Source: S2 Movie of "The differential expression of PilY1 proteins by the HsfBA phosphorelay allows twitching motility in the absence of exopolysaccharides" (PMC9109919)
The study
The authors study how the soil bacterium M. xanthus moves on surfaces with type IV pili, and how this depends on exopolysaccharides (EPS). They compare mini colonies of strains with mutations in EPS regulation, pili and gliding.

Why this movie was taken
It is a comparison strain for a movie of ΔepsW ΩcglB cells (no EPS, gliding gene disrupted). The caption gives this strain as ΔpilA ΩcglB: it lacks PilA, the major pilin that forms the pilus fibre, and has a transposon insertion in cglB, a gliding motility gene. Whether epsW is also deleted is not fully clear from the text. One panel of unlabelled cells, in transmitted light (probably phase contrast; no fluorescent marker is mentioned). According to the methods, cells were on a 1% CYE agarose pad at room temperature, filmed with a ×40 objective. One frame every 30 s; the printed clock runs from 0 to 300 s. No scale bar.

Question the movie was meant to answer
Do cells in and around a mini colony move when the major pilin is absent, and if so, how?

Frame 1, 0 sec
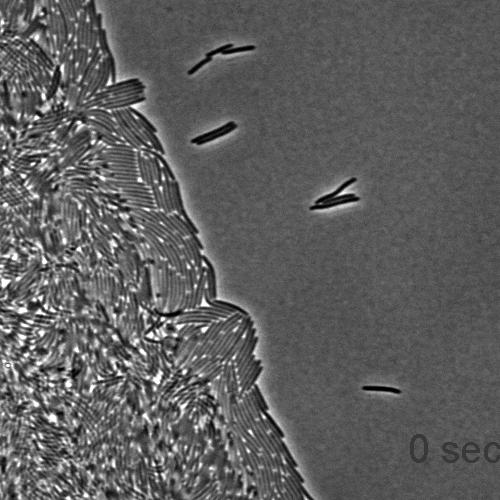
This is the edge of a *Myxococcus xanthus* mini colony, made of flexible rods that normally move over surfaces with two engines. In twitching, type IV pili built of PilA extend from the leading pole, attach to the surface or to EPS on neighbours, and retract to pull the cell forward. In gliding, envelope-spanning complexes along the cell body grip the substrate, with CglB as an outer-membrane adhesin. This strain should lack both: no pilin for the fibre, and a disrupted cglB. Other work also finds that pilA mutants make little EPS, so cell-cell adhesion may be weak too. The movie tests whether anything still moves cells; within 300 s, growth should add very little.

The colony starts compact. At its rim, cells lie flat and side by side in ordered patches, many parallel to the edge, as expected when stiff rods pack by growth and contact. Further in, the patches meet at sharp angles and cells overlap in several layers, making the close-up hard to resolve. One bundle juts out, but no long streams of cells leave the edge. The few outlying cells sit singly or in small groups, touching side by side or near their ends, probably as descendants of single cells that have not dispersed. One still frame cannot show whether any are moving.

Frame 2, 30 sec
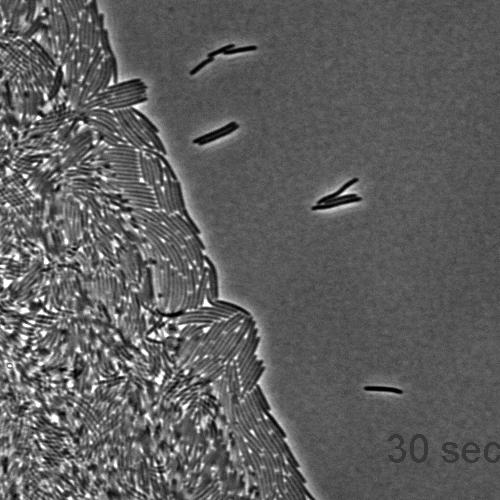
No cell visibly moves itself in these first 30 s, as expected if both engines are disabled. The outlying cells and the colony edge shift together by the same small amount and in the same direction, which is drift of the sample or stage: active cells would move along their own long axes, in different directions. Relative to their neighbours, the cells stay put. The end-to-end trio, the side-by-side pair and the splayed group keep their contacts and angles, and the jutting bundle neither lengthens nor retracts.

In motile *M. xanthus*, cells move at up to a few micrometres per minute, so half a minute could carry a cell a noticeable fraction of its length. Motile cells also pause, though, so one interval cannot prove paralysis. Inside the colony, recognisable gaps and patches also persist, with no flow of cells between them, but single cells in the overlapping layers are too poorly resolved to exclude small movements.

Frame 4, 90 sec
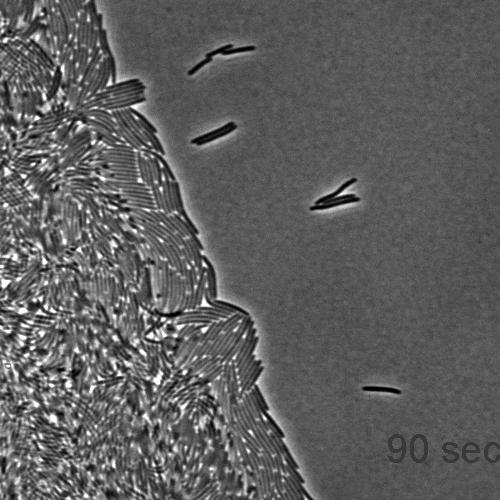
The outlying cells still do not move themselves. After 90 s, this makes pausing a weaker explanation: all nine or so, in separate groups, would have to be paused together, whereas motile *M. xanthus* cells pause and reverse independently. Loss of both engines explains the stillness more simply. The outliers again share one small sideways shift with the deep colony, so it is still drift. The splayed group is informative because its cells touch at one end and stay open at the other, with no sliding or closing of the angle. Contact alone therefore does not set these cells moving.

Parts of the colony rim have begun to differ very slightly from this shared drift. The patch above the jutting bundle and the lobe beside the notch have crept outward by roughly 1% of a cell length relative to the outliers, while the middle of the rim and the deep layers stay put. The motion is collective, with neighbours keeping their order, and is not along each cell's own axis. It therefore looks like pushing from behind, probably by growth of the packed cells, rather than self-propulsion. The displacement is still close to the limit of what this movie can show.

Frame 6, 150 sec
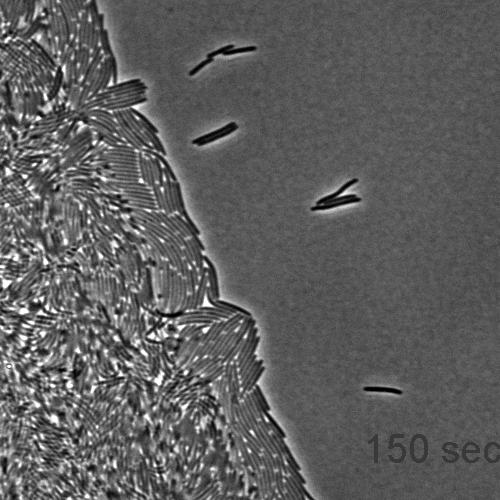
The outlying cells remain without self-propulsion at 150 s. The lone cell, the trio, the pair and the splayed group keep their relative positions to within about half a percent of a cell length, so their shared shift is still drift. Both isolated cells and cells touching neighbours stay still, so lack of contact does not explain the immobility. In other work, *cglB* mutants can glide for a time after receiving CglB from touching donor cells (PMC3721248), but here every neighbour should carry the same lesion.

The rim is now visibly rearranging, though slowly. The upper rim patch and the lobe at the notch have crept outward by about 1.5 to 2% of a cell length, roughly in proportion to the elapsed time. At the notch, the arched edge cell has begun to straighten and the triangular gap behind it has widened by about 40% since the start. Each cell probably grows by only about 1% in this time, but in a tight patch such small elongations can add up and push the free edge outward, so growth pressure is the likeliest cause. Further in, the crossed cells bordering the gap keep their angle and the curved cells keep their bend, as expected if only the edge is free to yield.

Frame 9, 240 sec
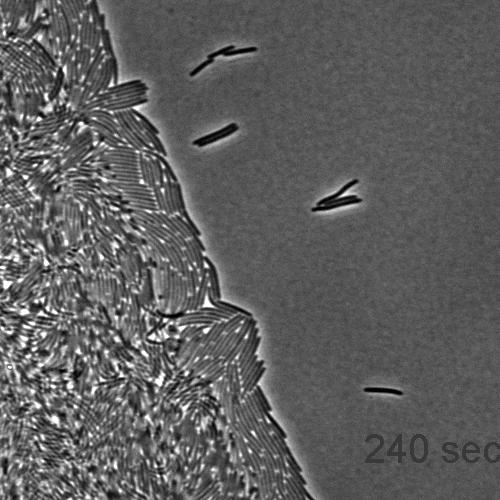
The cells still do not propel themselves after 240 s, long enough for motile *M. xanthus* to cover a substantial part of a cell length or more. The lone cell, pair, trio and splayed group hold their places relative to one another, so only drift moves them. Against that fixed background the colony edge keeps creeping: the upper rim patch and the notch lobe are now displaced outward by about 3% of a cell length. The edge cell at the notch has become nearly straight and the gap behind it has stopped widening. The jutting bundle keeps its length, and the crossed cells beside the gap hold their angle. The deep layers show no net displacement, although overlap could still hide small movements of single cells.

The isolated cells do not pivot or jitter on the agar; probably the thin liquid film and surface contact hold them in place. This also sharpens the reading of the rim: only cells packed against growing neighbours are displaced, as growth pressure would predict. Immobility of the outliers alone cannot distinguish missing engines from cells that are stuck or unhealthy, but the known lesions make missing engines the likelier cause. The strain thus gives a baseline of slow, passive edge creep. Cells of *ΔepsW ΩcglB*, which should retain PilA, would have to move faster than this, and independently of one another, to point to pili rather than growth.

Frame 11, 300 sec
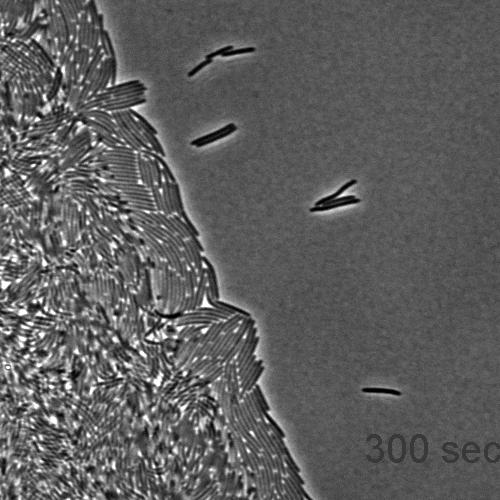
An edge cell in the rim patch above the jutting bundle parts from its neighbour between 240 and 270 s: a narrow bright gap opens along part of its length while both its ends stay in line with the rim, and the gap persists at 300 s. The change arises within one 30 s interval at a place where the patch had been creeping outward, so the cell probably bowed or slipped as growth pressure was released; a tilt or lifting of the inner neighbour could also contribute. It does not travel along its axis, so this is not self-propulsion. By now the upper rim has advanced by about 4% of a cell length since the start and the notch lobe by about 3.5%, while the middle of the rim and the deep layers show almost no net movement.

The outlying cells end the 300 s without any visible self-propulsion. None has slid along a partner, left its group or reversed, so the movie gives no sign of a third engine strong enough to move cells on this agar. The likely low EPS of a pilA mutant adds an ambiguity: cells here may lack both the pulling fibre and much of the EPS it can attach to. The *ΔepsW ΩcglB* comparison helps because those cells also lack EPS but should keep PilA. If they move, missing EPS alone cannot explain the stillness here, and pilus loss becomes the stronger explanation.

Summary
*M. xanthus* normally crosses surfaces by twitching, in which PilA fibres extend, attach and retract, and by gliding, in which CglB helps cell-body complexes grip the substrate. This strain should lack both. From 0 to 300 s, about nine outlying cells (a lone cell, a pair, an end-to-end trio and a splayed group) did not propel themselves, pivot, separate or reverse. They kept their relative positions to within about half a percent of a cell length and shared only drift, which wandered sideways and back and added a small steady shift across that direction.

The colony kept its overall plan: aligned patches at the rim, overlapping layers inside, and a jutting bundle of constant length. Parts of its edge nevertheless crept outward relative to the outliers. The patch above the bundle and the lobe at the notch advanced steadily, reaching about 4% and 3.5% of a cell length by 300 s, while the middle of the rim and the deep layers showed almost no net movement. At the notch, an arched edge cell straightened and the gap behind it grew by about half, mostly by 210 s. Between 240 and 270 s, an edge cell above the bundle parted from its neighbour, leaving a narrow gap that persisted. Growth pressure probably drives these small collective movements.

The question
Without PilA and with *cglB* disrupted, cells show no active movement during these 300 s. What does move is the colony edge, slowly and in whole patches, as passive pushing would produce. The answer is clear for the outlying cells and the resolvable rim. It is less complete for the deep layers, where the overall pattern persists but single cells are unresolved. The movie cannot say which lesion stops the cells, show that they are healthy, or exclude movement slower or rarer than 300 s reveals. In the companion *ΔepsW ΩcglB* movie, cells inside the mini colony rearrange strongly within the same 300 s, which supports pili as the engine missing here. In other work on polystyrene in methylcellulose, EPS-deficient, gliding-deficient cells also move unless pilA is deleted (PMC3016331). The *epsW* status remains uncertain, as does the EPS level: pilA mutants are reported as EPS-negative (PMC4319316), but another study scored them as making EPS (PMC3016331).

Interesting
1. The rim yields in two ways: slow steady creep, and a local gap opening within 30 s. Stiff cells may store bending under growth pressure and then slip or bow. I am sure of the changes but not of the cause; drying of the liquid film or a cell tilting out of focus could contribute. Drift-corrected tracking for an hour, with and without a growth inhibitor, would test this.

2. The rim is an ordered sheet, whereas the interior is layered and disordered. In non-motile *E. coli* colonies, growth pressure makes cells buckle out of the plane, leaving a single-layer margin whose growth drives expansion (PMC6411370). The creeping edge and unmoving interior here fit that picture, but the origin of the layers is a guess, since spotting could also pile up cells. Following single cells into colonies with confocal imaging would show when the layers form.

3. Outlying cells remain in contact, some side by side, without working engines. They may be sisters that slid past each other during growth, held by capillary forces or residual adhesion. The contacts are certain, but kinship is not. Lineage imaging would test kinship; wetter pads and strains with different EPS levels would test what holds them together.

